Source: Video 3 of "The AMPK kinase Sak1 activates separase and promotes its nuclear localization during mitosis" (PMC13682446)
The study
The authors work in budding yeast (Saccharomyces cerevisiae) on separase (Esp1), the protease that cuts cohesin at anaphase onset, and ask how the kinase Sak1 and the separase-binding protein securin (Pds1) relate to it.

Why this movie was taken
It compares two deletion strains in the same field, pds1Δ (no securin) and sak1Δ (no Sak1). Cells were arrested in metaphase by depleting Cdc20, released by restoring it, then mixed in a concanavalin-coated chamber and imaged by Airyscan2. Both strains express Esp1-eGFP (green, separase). Only pds1Δ cells also carry Htb2-mCherry (red, histone, marks nuclei), so cells with a red nucleus are pds1Δ and cells without are sak1Δ. Three panels, left to right: EGFP, mCherry, merge. There are 18 frames; the printed clock runs from 0 to 51 min, which implies about 3 min per frame, although the caption says 2 min. Scale bar 10 µm.

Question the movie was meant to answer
Where is the separase signal within cells of each strain, does it change over time after release, and do the two strains differ?

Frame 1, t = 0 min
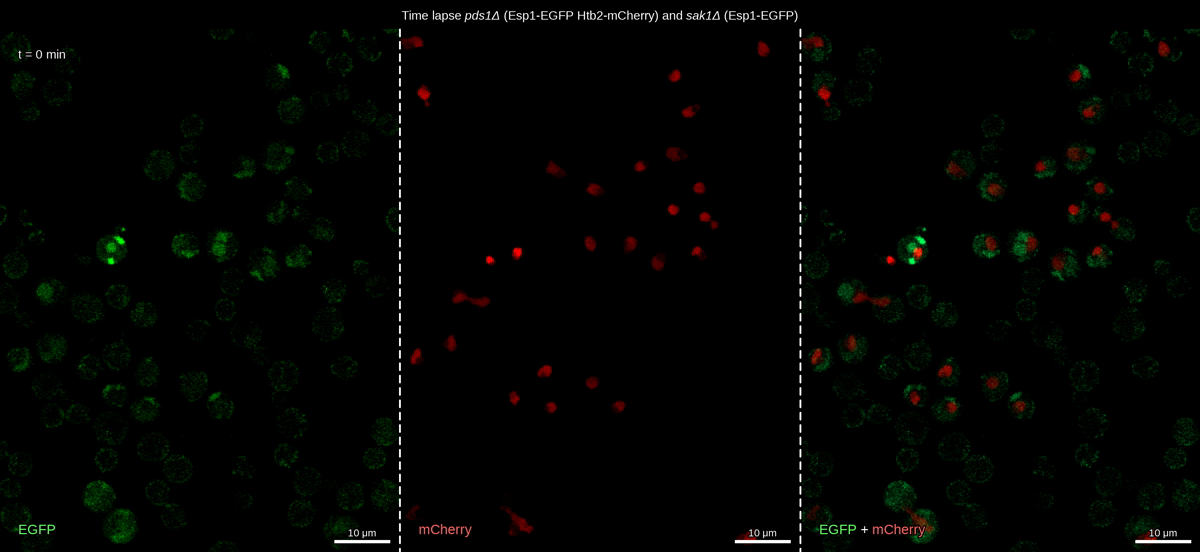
Separase (Esp1) is the protease that opens the cohesin rings holding sister chromatids together. Before anaphase, securin (Pds1) binds and inhibits it, and in earlier yeast work securin also helped bring Esp1 into the nucleus and onto the spindle. Cdc20 activates the APC/C, which destroys securin and frees separase. Sak1 is best known as an activating kinase of Snf1; its link to separase is what is being tested. Restoring Cdc20 should let both strains proceed through anaphase, so the movie asks where Esp1 sits without securin or without Sak1.

At the start, pds1Δ cells hold most of their Esp1-eGFP outside the chromatin: it fills the cytoplasm, often in patches beside the histone-marked nucleus, which is only about 0.7 times as bright in Esp1 as its surroundings. In wild-type cells of a companion movie most nuclei are several times brighter than the cytoplasm, so this fits weak nuclear import or retention without securin, though some round patches may be vacuolar fluorescence. Most pds1Δ nuclei are single compact masses, but a few stretch between mother and bud. The longest, two masses about 4 µm apart on a bridge, has probably begun anaphase. The shorter ones need not have: in Cdc20-depleted cells the metaphase nucleus spans the neck while chromatin shifts through it (PMC5365125), and pds1Δ is reported to delay anaphase rather than advance it (PMC5880407).

The sak1Δ cells show fainter, speckled Esp1 with no obvious nuclear or spindle focus, but with no histone marker their nuclei cannot be placed. One pds1Δ cell with intense blobs is an outlier, possibly aggregated or dying.

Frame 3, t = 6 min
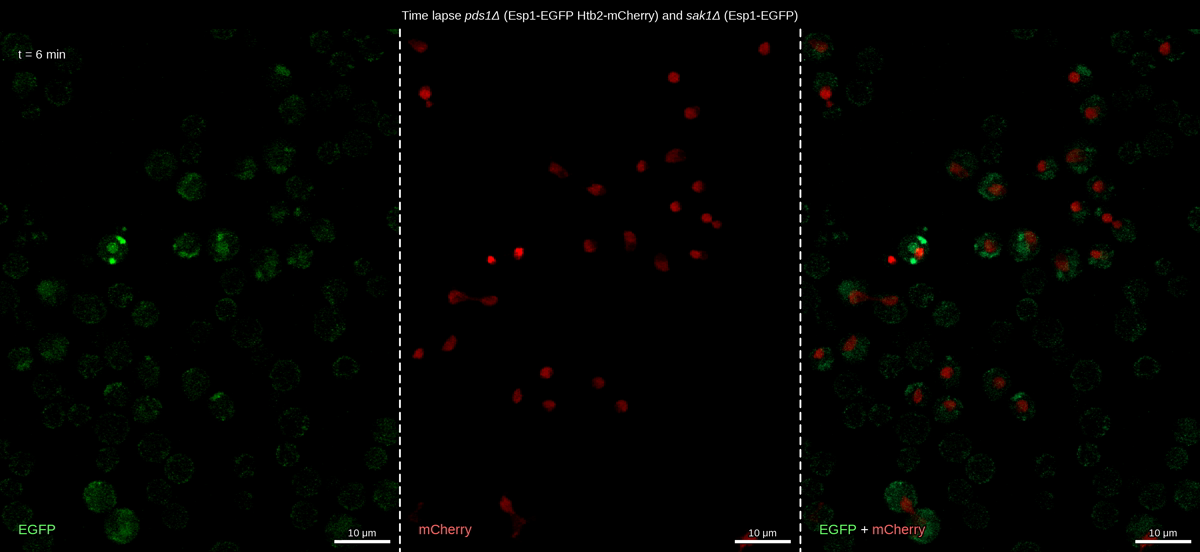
The most advanced pds1Δ cell keeps pulling its chromosomes apart. Its two histone masses, on either side of the bud neck, move from roughly 4 to nearly 6 µm apart in 6 min, and the thick bridge between them thins to a faint thread. That fits anaphase spindle elongation, with trailing chromatin, perhaps chromosome arms or rDNA, still joining the halves.

The large pair near the lower edge does something different: its stretched nucleus passes much of its chromatin through the neck, so the upper cell body goes from holding about a tenth of it to about two thirds within 6 min, most of this in the first 3. Such transits between mother and bud are known from Cdc20-depleted metaphase cells, where opposed cytoplasmic microtubules are thought to pull on the nucleus (PMC5365125), so this cell may still be in metaphase. Most other pds1Δ nuclei stay compact, so the cells are not advancing together.

Esp1 does not visibly gather on the dividing chromatin and remains mainly cytoplasmic in pds1Δ cells. Enough active separase may therefore act from a small nuclear pool below detection, although cohesin cleavage itself is not visible here. The sak1Δ cells keep weak, speckled Esp1 with no new focus. Slight dimming in both strains is probably bleaching, so it does not show Esp1 loss.

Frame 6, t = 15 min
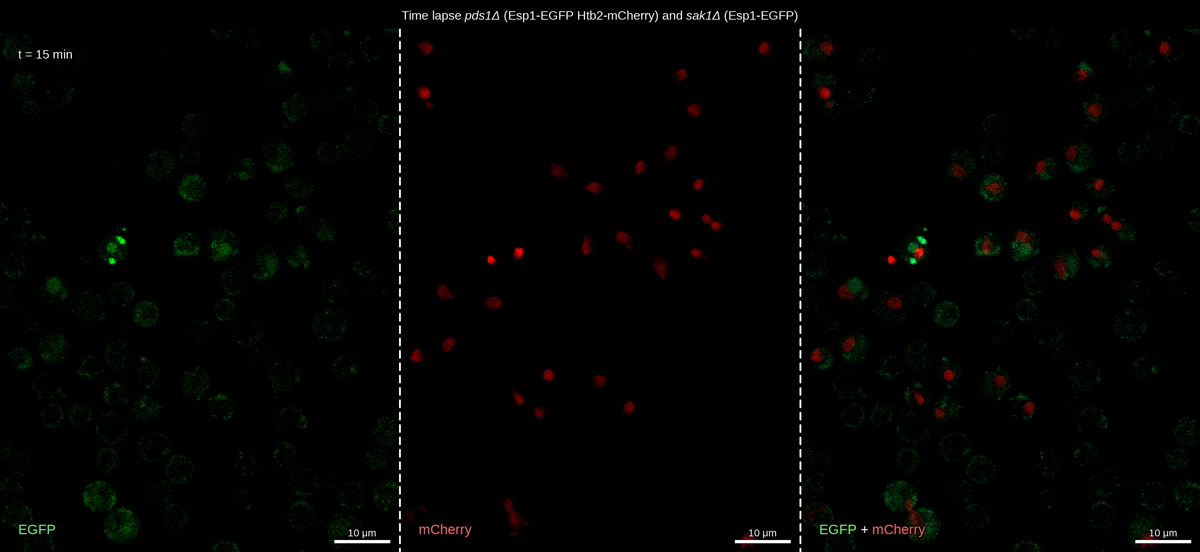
The most advanced pds1Δ cell resolves its chromatin bridge and continues anaphase. Its histone thread is no longer detectable by 9 min, while the two masses move steadily from about 6 to 9 µm apart, roughly 0.3 µm/min. Their tapered tails, still pointing at each other, shorten, and the bud-neck side of one mass rounds up. This is probably late spindle elongation pulling the last trailing arms or rDNA clear, so this cell can complete segregation without securin.

Other nuclei move chromatin without dividing it. A closely paired set of masses stays about 2 µm apart, yet between 6 and 9 min the larger lobe gives up its lead, falling from about two thirds of the histone signal to about 40%: chromatin has passed through the constriction, as in a metaphase transit across the neck. In the large lower pair, chromatin flows back the other way. One compact nucleus crosses its cell by about 2.4 µm at 9 min, and another moves about 2 µm, stretching at 9 min and then compacting. Cytoplasmic microtubules, perhaps with dynein, probably pull on these nuclei.

Esp1 still shows no gathering on chromatin in pds1Δ cells, even during this segregation, and most sak1Δ cells keep their weak, speckled signal. Continued dimming is probably bleaching.

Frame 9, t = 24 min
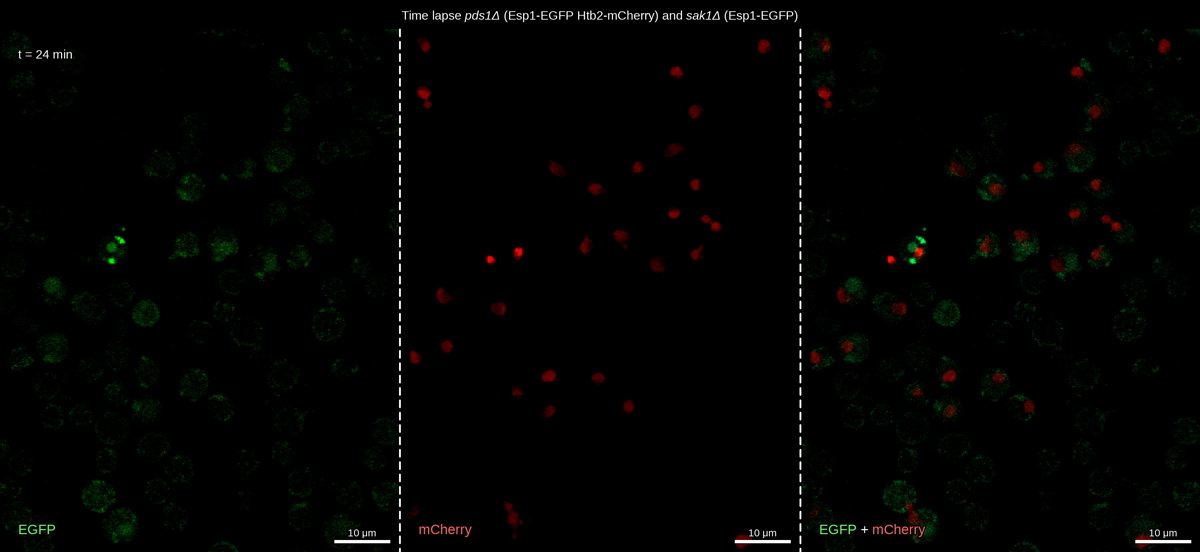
The most advanced pds1Δ cell is reaching the end of spindle elongation. Its histone masses separate from roughly 9 to just under 10 µm by 18 min, then slow and level off near 10 µm, as expected when the spindle approaches full length in late anaphase.

Elsewhere, whole nuclei shift within their own cells. In a cell of the lower group, a nucleus that had been lying at one edge moves back inward by about 1.4 µm at 18 min. Its distance from the nucleus of the neighbouring cell therefore rises from about 4.5 to 6.5 µm, but these look like two separate cells rather than sister masses in anaphase. A long tapered nucleus draws back into a compact mass without dividing, while another stretches, again suggesting transient pulling. The close pair keeps most of its chromatin in the same lobe, still about 2 µm from the other.

Esp1 stays mainly outside the chromatin, with round patches beside it, even in late anaphase. Most sak1Δ cells remain weak and speckled. One histone-free cell instead brightens by about a quarter while its neighbours dim, its Esp1 signal remaining diffuse. It could be sak1Δ, or pds1Δ with its nucleus out of focus; coming into focus, or rising autofluorescence in an unhealthy cell, could explain the gain as well as more Esp1.

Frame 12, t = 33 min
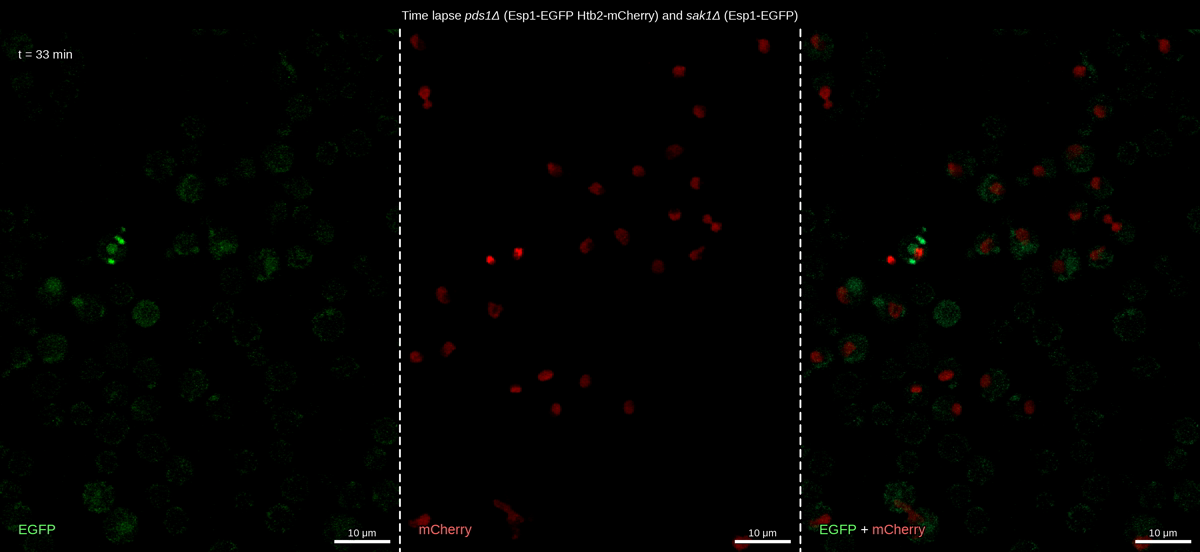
The pds1Δ nuclei keep moving and changing shape, but no compact nucleus clearly divides in these 9 min. One nucleus travels about 2.5 µm to the edge of its cell, most of it in two steps, perhaps pulled toward a bud neck by microtubules. One of the two masses from the first dividing cell stretches by 27 min, then re-forms with a dim centre by 33 min, possibly chromatin folded around the nucleolus or pressed by a vacuole. The large lower nucleus lengthens from about 5.5 to 7 µm and pushes nearly half of its chromatin back into the upper cell body, yet stays joined, which fits continued transits through the neck. The closely paired masses are still about 2 µm apart, and the nucleus near the upper edge keeps a smaller lobe, about a quarter of its chromatin, across a constriction. Compact nuclei could be still in metaphase or already past anaphase; without cell outlines, histone alone cannot separate these.

Esp1 mostly stays beside the chromatin in pds1Δ cells. In two lower cells it overlaps the nucleus at 24 to 30 min, but both nuclei look dim at first, and the signal is largely beside them again by 33 min, so this is probably overlap in depth rather than import. Most sak1Δ cells stay faint and speckled. The brighter histone-free cell remains diffuse and bright, with no nucleus coming into view.

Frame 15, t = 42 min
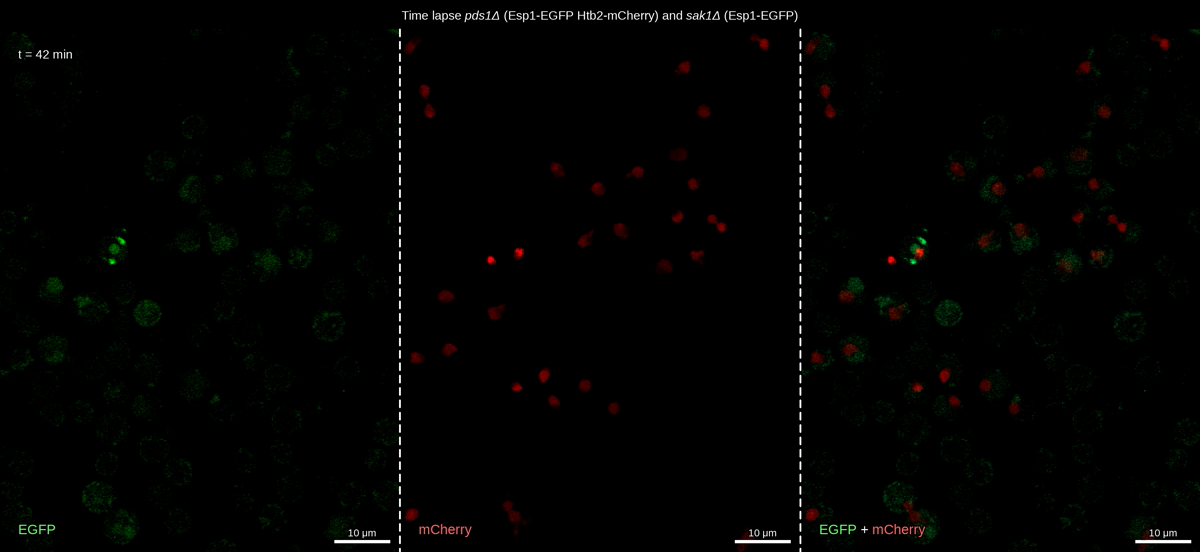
A further pds1Δ cell now drives its chromosomes apart, showing that anaphase is still occurring well after Cdc20 was restored and that this population is far from synchronous. Near the upper edge, two touching histone masses, one already smaller at 33 min, separate steadily from about 2 to 4 µm. The smaller mass grows until the two are nearly equal by 36 min, and the bridge between them thins almost to nothing by 42 min, consistent with spindle elongation moving chromatin into the bud.

At the opposite upper corner, another nucleus pushes out a new lobe at 36 min. By 42 min it holds about a sixth of the chromatin some 2 µm away, which could be anaphase onset or a metaphase transit through the neck. Other nuclei are repositioned whole. One jumps about 2 µm by 36 min, then holds; an oval nucleus turns by 36 min, perhaps as its spindle reorients; and some extend short tails by 42 min. The lower stretched nucleus remains joined.

Esp1 gains no clear chromatin focus. It comes to overlap one dimming nucleus, but the Esp1 patch was already there and the chromatin moved about 1.4 µm toward it, so overlap in depth is likelier than import. Most histone-free cells keep faint, speckled Esp1, and the brighter one stays diffuse.

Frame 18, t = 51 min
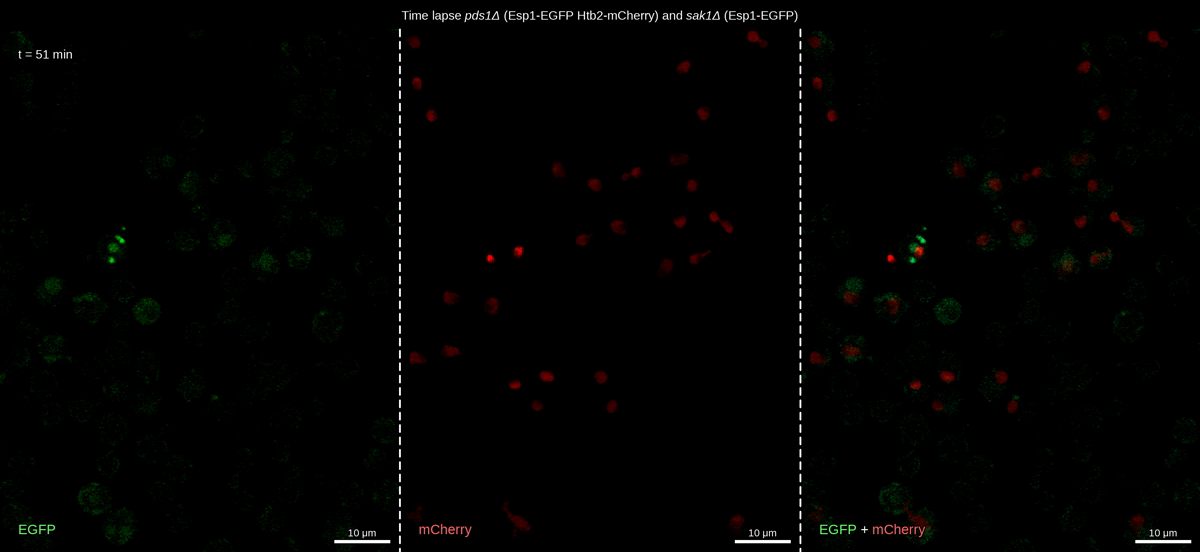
The second dividing pds1Δ cell completes its separation, so loss of securin does not prevent anaphase, although the cells enter it at very different times. The pair near the upper edge separates steadily from about 4 to 6.5 µm, close to the rate of the first dividing cell, consistent with a similar spindle elongation, and no thread is detectable from 45 min. In the first cell, the masses instead come closer, from about 9 to 7 µm at 45 to 48 min and 8 µm at 51 min, perhaps relaxing after spindle breakdown.

Other nuclei pass chromatin between lobes without a clear split. At the opposite upper corner, the new lobe goes from about a sixth of the chromatin to four fifths while staying about 2 µm from the rest; whole-nucleus transit explains this reversal better than anaphase, which should divide chromatin evenly. The large lower nucleus swings into the upper cell body at 45 min and mostly out again by 51 min. The close pair opens to about 3 µm with even halves, perhaps early anaphase, and another nucleus gathers about a quarter of its chromatin in a small second mass. Some tails lengthen, but one retracts by 51 min.

Esp1 still builds no focus on separating chromatin in pds1Δ cells and stays mostly beside it. Histone-free cells remain faint and speckled, while the brighter one dims slightly but stays diffuse. Without a nuclear marker or cell-cycle readout, this movie cannot show whether sak1Δ cells have progressed through anaphase.

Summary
Separase (Esp1) cuts cohesin at anaphase. Securin (Pds1) restrains it and, in earlier yeast work, also helps bring it into the nucleus. Restoring Cdc20 activates APC/C, which should allow anaphase. In this movie at least two pds1Δ cells segregated chromosomes, far apart in time. The most advanced cell drew its histone masses from about 4 to 9 µm apart by 15 min, lost its chromatin bridge by 9 min, and levelled off near 10 µm around 24 min. An upper-edge pair separated from about 2 µm after 33 min to 6.5 µm at 51 min. Several other nuclei passed chromatin back and forth between lobes without splitting, like the metaphase transits across the bud neck described in Cdc20-depleted cells (PMC5365125), or shifted as a whole within their cells. Esp1 stayed mainly beside the chromatin in pds1Δ cells and faint and speckled in most sak1Δ cells. The general dimming is probably bleaching; wild-type cells in a companion movie fade similarly.

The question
Largely answered for pds1Δ. Esp1 is mainly extranuclear, often in patches beside a nucleus only about 0.7 times as bright as its surroundings at 0 min; in wild-type cells of a companion movie most nuclei are several times brighter than the cytoplasm. Esp1 does not visibly move onto chromatin during segregation (15, 24, 42 and 51 min), and the few overlaps with a nucleus look like overlap in depth. Most histone-free, presumed sak1Δ, cells show weaker, speckled signal without a nuclear focus, and no consistent relocation follows. Companion SAK1-E50K cells, also without a histone marker, show obvious nuclear-shaped Esp1, so a strong nuclear pool in sak1Δ should have been visible. The strains therefore differ in brightness and pattern, and both lack the wild-type nuclear signal. Unresolved are small nuclear pools in either strain, anaphase in sak1Δ cells, and the identity of one histone-free cell that brightened by about half before fading.

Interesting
1. Faint sak1Δ signal, often a speckled rim, may mean less Esp1, or mostly autofluorescence with Esp1 below detection. Untagged cells in a companion movie show a similar faint rim, though display scaling may differ. The weakness is clear, its cause uncertain. Imaging an untagged sak1Δ strain and blotting Esp1 in both strains and wild type would separate these; adding Htb2-mCherry to sak1Δ would test nuclear Esp1.

2. The first dividing cell's histone masses lie nearer each other at 45 to 51 min (about 7 to 8 µm) than at 24 min (about 10 µm). This could be nuclei relaxing inward after spindle breakdown, implying mitotic exit without securin. I am moderately confident of the movement, less of its cause; cell drift or tilt could contribute. A tubulin marker and a bud-neck septin or myosin marker would test it.

3. The large lower nucleus shuttles rather than simply stalling: the upper cell body holds about 10% of its chromatin at 0 min, two thirds at 6 min, over half at 45 min and little more than 10% at 51 min. It may still be in metaphase, because Cdc20 has not yet acted or because too little Esp1 reaches the nucleus; pds1Δ is reported to delay anaphase (PMC5880407). The shuttling is clear, the reason a guess. Scc1 cleavage, spindle and rDNA markers, a wild-type comparison and many more cells would distinguish these.

